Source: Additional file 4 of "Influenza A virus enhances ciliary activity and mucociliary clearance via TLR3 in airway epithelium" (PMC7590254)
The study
The authors keep pieces of mouse trachea in short-term organ culture, expose them to influenza A virus (IAV) or other treatments, and measure the beating of the airway cilia and the fluid flow they drive. They also test whether Toll-like receptor 3 has any role.

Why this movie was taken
It is the infected half of a pair; Additional file 3 is the uninfected control. The trachea is from a wild-type female BALB/c mouse, 9 to 11 weeks old, cultured for 1 h with IAV (H3N2 strain A/Yokohama/110/2009). Cilia tips were labelled with Indian ink diluted 1:100 in culture medium, so the dark mark follows the motion of the tips; there is no fluorescent marker. Single grey-scale panel, filmed through a microscope with a high-speed camera at 23–28 °C. The methods give recording at 300 frames per second; it is not stated whether the file keeps every recorded frame. No clock or scale bar is visible in the frames supplied.

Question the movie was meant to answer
How do ink-labelled cilia tips move after 1 h with IAV, in rate, extent and speed of each stroke, compared with the control?

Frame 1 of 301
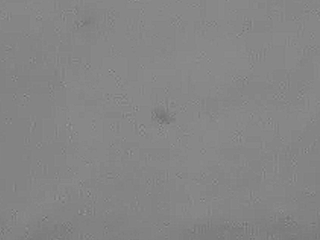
The tissue is mouse tracheal epithelium, whose multiciliated cells each carry a tuft of a few hundred motile cilia. In each cilium, ATP-driven dynein arms slide the microtubule doublets, and the axoneme turns that sliding into a fast, extended power stroke and a slower, bent recovery stroke. Neighbouring cilia beat in a shared direction, and in the animal this carries mucus and trapped particles toward the larynx. Calcium, cyclic nucleotides and extracellular ATP can all adjust the beat.

The experiment asks whether 1 h with IAV has altered that motor output. From other work, the virus can bind sialic acids and enter cells within this time, but progeny release takes several hours. An effect this early would therefore more likely come from attachment, sensing or signalling than from loss of ciliated cells; TLR3, an endosomal sensor of double-stranded RNA, is one candidate.

Here the unstained cilia are not resolved, and ink probably held on one tip or a small group of tips provides the readable mark, a small, soft-edged dark spot near mid-field. A fainter spot lies some distance away and may be another labelled site or loose ink. One frame cannot show whether the cilia are beating or which stroke they are in, so this is only a starting position.

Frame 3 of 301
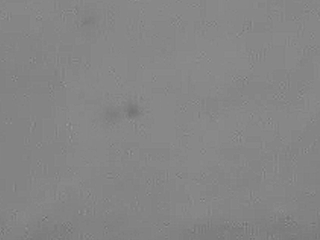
The labelled cilium tip, or small group of tips, appears to be moving, so dynein in these axonemes is probably still driving bending after 1 h with virus. Its ink mark travels in one direction in two steps of similar size, about one and a third mark-widths in all. The fainter distant spot hardly shifts, so the whole tissue is not drifting. If every recorded frame was kept, this sweep took about 7 ms, a small part of a beat cycle at the rates of roughly 10–20 per second usual for mouse trachea.

Such a fast, one-way sweep would fit part of a power stroke, but without the return for comparison it could also be recovery. Loose ink carried by ciliary flow is also possible until the mark reverses. A second, fainter mark trails and then leads the main one; it may be a neighbouring tip, or blending of successive frames, so it does not show that cilia are out of step. Beat rate and full stroke extent remain unknown.

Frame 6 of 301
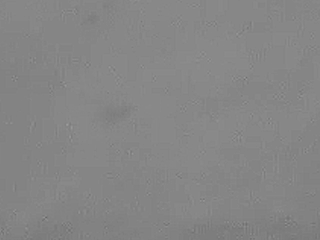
The labelled cilia tips appear to reach the end of their sweep and begin to turn back, as expected for tips tethered to beating axonemes. The ink mark advances about one more mark-width in the same direction, almost stops, then in the last frame spreads and fades with its density shifted back along its path. Slowing would fit the dyneins on one side of the axoneme being switched off before the opposing set bends it back. The fading could mean that the tip leaves focus as the cilium bends, or blending of frames during motion.

This weakens the loose-ink explanation, though a fuller return is needed. The fainter mark seen ahead earlier lay where the main mark then went and no longer stands apart, so blending is now likelier than a neighbouring tip, and true frame timing is less certain. Either stroke slows before it reverses, so whether this sweep was power or recovery depends on how fast the return is.

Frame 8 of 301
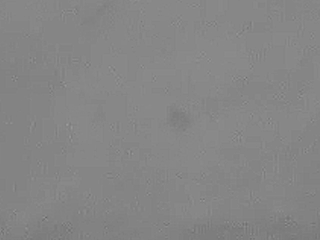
The labelled cilia tips now make a true return, so the ink is almost certainly held on tethered, beating axonemes. The mark crosses back about three mark-widths, with most of the distance covered within one frame interval while it is faint and split. The outward sweep took several intervals, so this faster return is more likely the power stroke and the first sweep recovery, ending where one dynein set hands over to the other.

The tips now lie beyond the point where the first frame caught them, so that frame fell part-way through the outward sweep. The seven or so intervals since then, roughly 23 ms if every frame was kept, are therefore less than one full beat, and the rate is below about 43 beats per second. A rest phase, common after airway power strokes, may still be to come.

The faint distant mark, still at first, now smears in roughly the same direction as the return. It may be a second labelled site starting its stroke slightly later, as in a metachronal wave, or loose ink pushed along by the power stroke; only a return of its own would show that it is tethered.

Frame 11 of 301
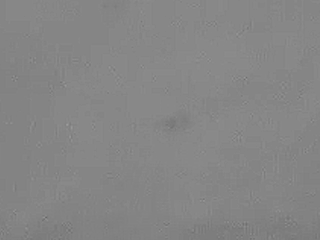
The labelled cilia tips slow at the end of the presumed power stroke, then start another recovery sweep, so dynein drive is switching direction again and the beat is repeating. The ink mark stays within about half a mark-width for two intervals, then splits and extends toward the far turning point. This brief pause fits the rest phase I expected, and the small sideways creep during it may be the cilium beginning to bend out of its power-stroke plane.

The distant mark has moved more than a mark-width in roughly the direction of the main mark's return, and it edges further that way as the main mark sets out again. A tethered tip should soon come back, whereas loose ink carried by the ciliary flow would keep going, so loose ink is now at least as likely as a second labelled site.

One cycle spans roughly ten intervals, or about 30 beats per second if every frame was kept. That is high for mouse trachea near room temperature, where untreated tissue filmed the same way beat at medians of about 13–18 per second (PMC9080152), so timing stays provisional. Beating clearly persists after 1 h with virus, but any change needs the control.

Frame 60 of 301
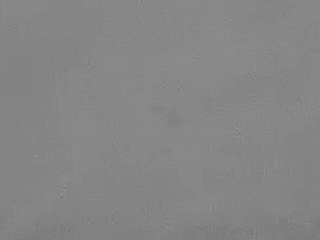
The labelled cilia are still beating steadily, with no visible change in rate or reach. That means ATP supply and dynein switching hold constant over the roughly five cycles elapsed, though such a short interval cannot reveal a slow viral effect.

The tips leave the end of the power stroke and cross back over about four intervals. They pause near the far turning point, then return with the biggest jump in the last interval as the mark turns faint and split. This supports the earlier assignment of the slower sweep as recovery and the faster one as power stroke, although the blended frames make the speed ratio unreliable. The cycle still takes about ten intervals and spans a little over three mark-widths, so stroke extent has not collapsed.

The distant mark kept moving the same way, never reversed, and left the field early in this interval while the labelled tips went out and back. It was therefore most likely loose ink carried by the ciliary flow, and my suggestion of a metachronal wave loses its support. It travelled roughly in the direction of the fast return, which agrees with that being the power stroke, though one drifting mark is slight evidence.

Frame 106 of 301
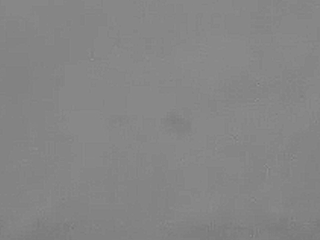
The labelled cilia keep the same beat after roughly four more cycles, so their axonemes still have ATP and still switch dynein sets on schedule. The cycle takes about ten intervals and the tips sweep about three mark-widths, showing no fatigue or shrinking stroke.

This cycle also separates the strokes better. The tips cross outward in roughly four intervals, by at most about a mark-width each, and slow at the far turn. They cover most of the return in two intervals, including one step of nearly two mark-widths. They then slow for about three intervals, creeping onward and sideways by about half a mark-width rather than stopping dead. That pattern strengthens the slow recovery, fast power and pause assignment: tips of isolated mouse tracheal cilia likewise make a fast effective stroke, drift slowly, then recover (PMC6197291).

A faint patch near the far turning point stays put after the tips leave, so it is probably an image remnant rather than a second tip. Whether the virus has changed this rhythm still needs the control.

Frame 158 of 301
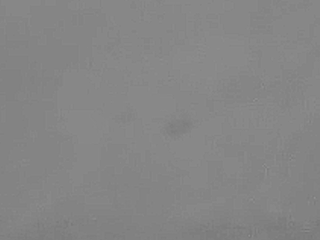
The labelled cilia keep the same beat after roughly five more cycles, so ATP supply and dynein switching still look steady under virus. The ink mark again sweeps about three mark-widths in a cycle of about ten intervals, and the matching phase with the previous frame fits an unchanged period.

The return is still the quicker stroke: the tips cover most of it in about two intervals, against about three outward, which supports recovery out and power back. The difference is modest, however, and the tips also linger for about two intervals at the far turn. My rest assignment therefore leans on known airway beats more than on the pause itself.

After the return, the tips shift sideways by about half a mark-width, and they undo that shift as they set out again. Seen from above, their path is thus closer to one curved arc, hooked at the rest end, than to an open loop. Recovery bending out of the power-stroke plane may still occur below what this mark resolves. The faint patch stays behind again, consistent with an image remnant.

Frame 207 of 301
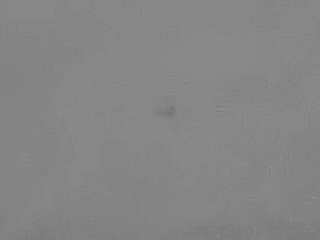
The labelled cilia keep beating regularly through roughly five more cycles, so their axonemes show no sign of tiring or of failing to switch dynein sets under virus. The cycle still takes about ten intervals and the tips sweep about three mark-widths, leaving rate and reach within what these blended frames can resolve.

The presumed power stroke again outpaces recovery, but modestly: the tips move more than a mark-width per interval on the return, against just under one at the fastest part of the outward sweep. Even a small speed asymmetry can help drive net flow, although the lower path of the tip in recovery, shown for isolated tracheal cilia (PMC6197291), usually matters too, and this view cannot show it.

The outward and return paths nearly overlap, and most of the sideways shift comes at the rest end, so the tips run close to a single curved track. The patch left at the far turn is almost gone one interval later, strengthening the image-remnant reading. Steadiness here does not exclude a viral effect already established before filming.

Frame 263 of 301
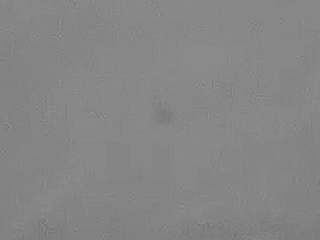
The labelled cilia keep their rhythm after five to six more cycles, so ATP supply and dynein switching still look steady under virus. A cycle takes about ten intervals and the tips sweep a little over three mark-widths, as before.

The ink mark leaves in steps of about one mark-width, slows toward the far turn, then covers about two mark-widths of the return in one interval. That asymmetry, clearer than in the last cycle, supports recovery out and power back, though the mark is faint and blended just before the jump.

The tips spend about four intervals near the rest end, creeping onward and sideways by about half a mark-width before they turn back. The pause therefore looks like a slow hand-over from the power-stroke dyneins to the recovery set rather than a fixed stop. The sideways shift is undone as they leave, which again fits a hooked arc. No progressive viral effect shows within this short clip.

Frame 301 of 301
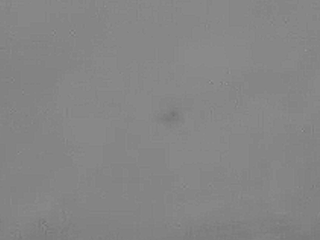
The labelled cilia finish the clip as they began: over about four more cycles their tips sweep roughly three mark-widths in about ten intervals, so the axonemes keep enough ATP and ordered dynein switching throughout.

This last cycle supports the stroke assignment. The tips take about five intervals to move out, slow for about two at the far turn, then make about three-quarters of the return within two intervals, with the rest end still ahead of them. The mark is faint and split mid-return, so peak speed cannot be read, but a return about twice as quick fits recovery out and power back.

Across 28 to 29 cycles, neither rate nor reach declines: the interval between beats varies by less than one frame and stroke extent by only a few per cent. There is no sign of progressive ciliary failure after 1 h with IAV. A virus-induced speeding or slowing could already be in place, for example through extracellular ATP, calcium or cAMP. Only the control, with confirmed frame timing, can show that, and this wild-type clip cannot test TLR3's role.

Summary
Multiciliated cells of the mouse trachea move mucus because dynein slides the microtubule doublets of each cilium, and alternating dynein activity bends it into a power and a recovery stroke. Ink on one tip or a small group of tips reports that cycle after 1 h with IAV. Frame 1 catches the tips part-way through an outward sweep that ends at frames 5–6; by frame 8 they have returned, showing that they are tethered to beating axonemes. Each later cycle repeats this: about four frame intervals outward (probably recovery), about two back (probably power), then a creeping turn at the rest end. A separate faint mark drifts away in roughly the direction of the fast return and leaves the field by about frame 21 without reversing, so it was probably loose ink in the ciliary flow. The tips beat once every 10.5 intervals or so, 28–29 beats in all. If every frame was kept, that is about 35 ms per beat over 1 s. Rate and reach do not decline, so ATP supply and dynein switching stay steady through frame 301.

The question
This movie, set beside Additional file 3, answers the question partly. After 1 h with IAV, the labelled tips beat once per 10.5 intervals, near 29 beats per second at 300 frames per second. The control tips beat once per 15.7 intervals, near 19 per second, so the infected tips beat about 1.5 times as often if both files have the same timing. Untreated mouse trachea filmed by the same method gave medians of about 13–18 per second, with single cilia up to about 23 (PMC9080152), so the control rate is ordinary and the infected one high. The infected tips sweep a little over three mark-widths, about 2.6 times the control's extent in image units, but no scale bar shows that magnification is equal. The middle part of the return takes about 1.2 intervals against 2.4 outward; in the control it takes 2.4 against 3.2. Both strokes are therefore shorter in time despite the longer sweep. Fast returns are best seen in frames 100–103, 257–260 and 299–301; blended frames hide peak speed. One mark per condition cannot establish the population effect or its cause. Faster flow in the paper's infected bead movie (Additional file 2) than in its control (Additional file 1) points the same way.

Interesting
1. The beat is very even: beat-to-beat spacing varies by less than one frame, as it does in the control. IAV may thus have shifted the set point, for example through calcium, cAMP or extracellular ATP, without making the rhythm irregular. I am confident of the regularity, not of its cause. Test it with unblended recordings of the same cilium before and after virus, with calcium imaging or apyrase to remove extracellular ATP.

2. The infected tips follow a curved track hooked at the rest end. The outward and return paths nearly overlap, and the small loop between them has no fixed handedness, whereas the slower control traces a narrow loop of nearly constant handedness. Faster beating might narrow the loop, but coarser sampling of each beat could hide it. I am unsure. Test it by tracking tips at a higher frame rate in side and top views, with virus and without.

3. Pauses account for much of the shorter beat. The tips spend about 2.7 intervals at the far turn and 4.1 near the rest end, against 4.8 and 5.3 in the control, while the strokes also shorten. In isolated mouse tracheal cilia, raising pH likewise shortens both the interval between beats and the effective stroke (PMC11312401). Whether virus acts through the same axonemal controls is a guess. Test it by timing each phase in many control, IAV-treated and ATP-treated cilia.

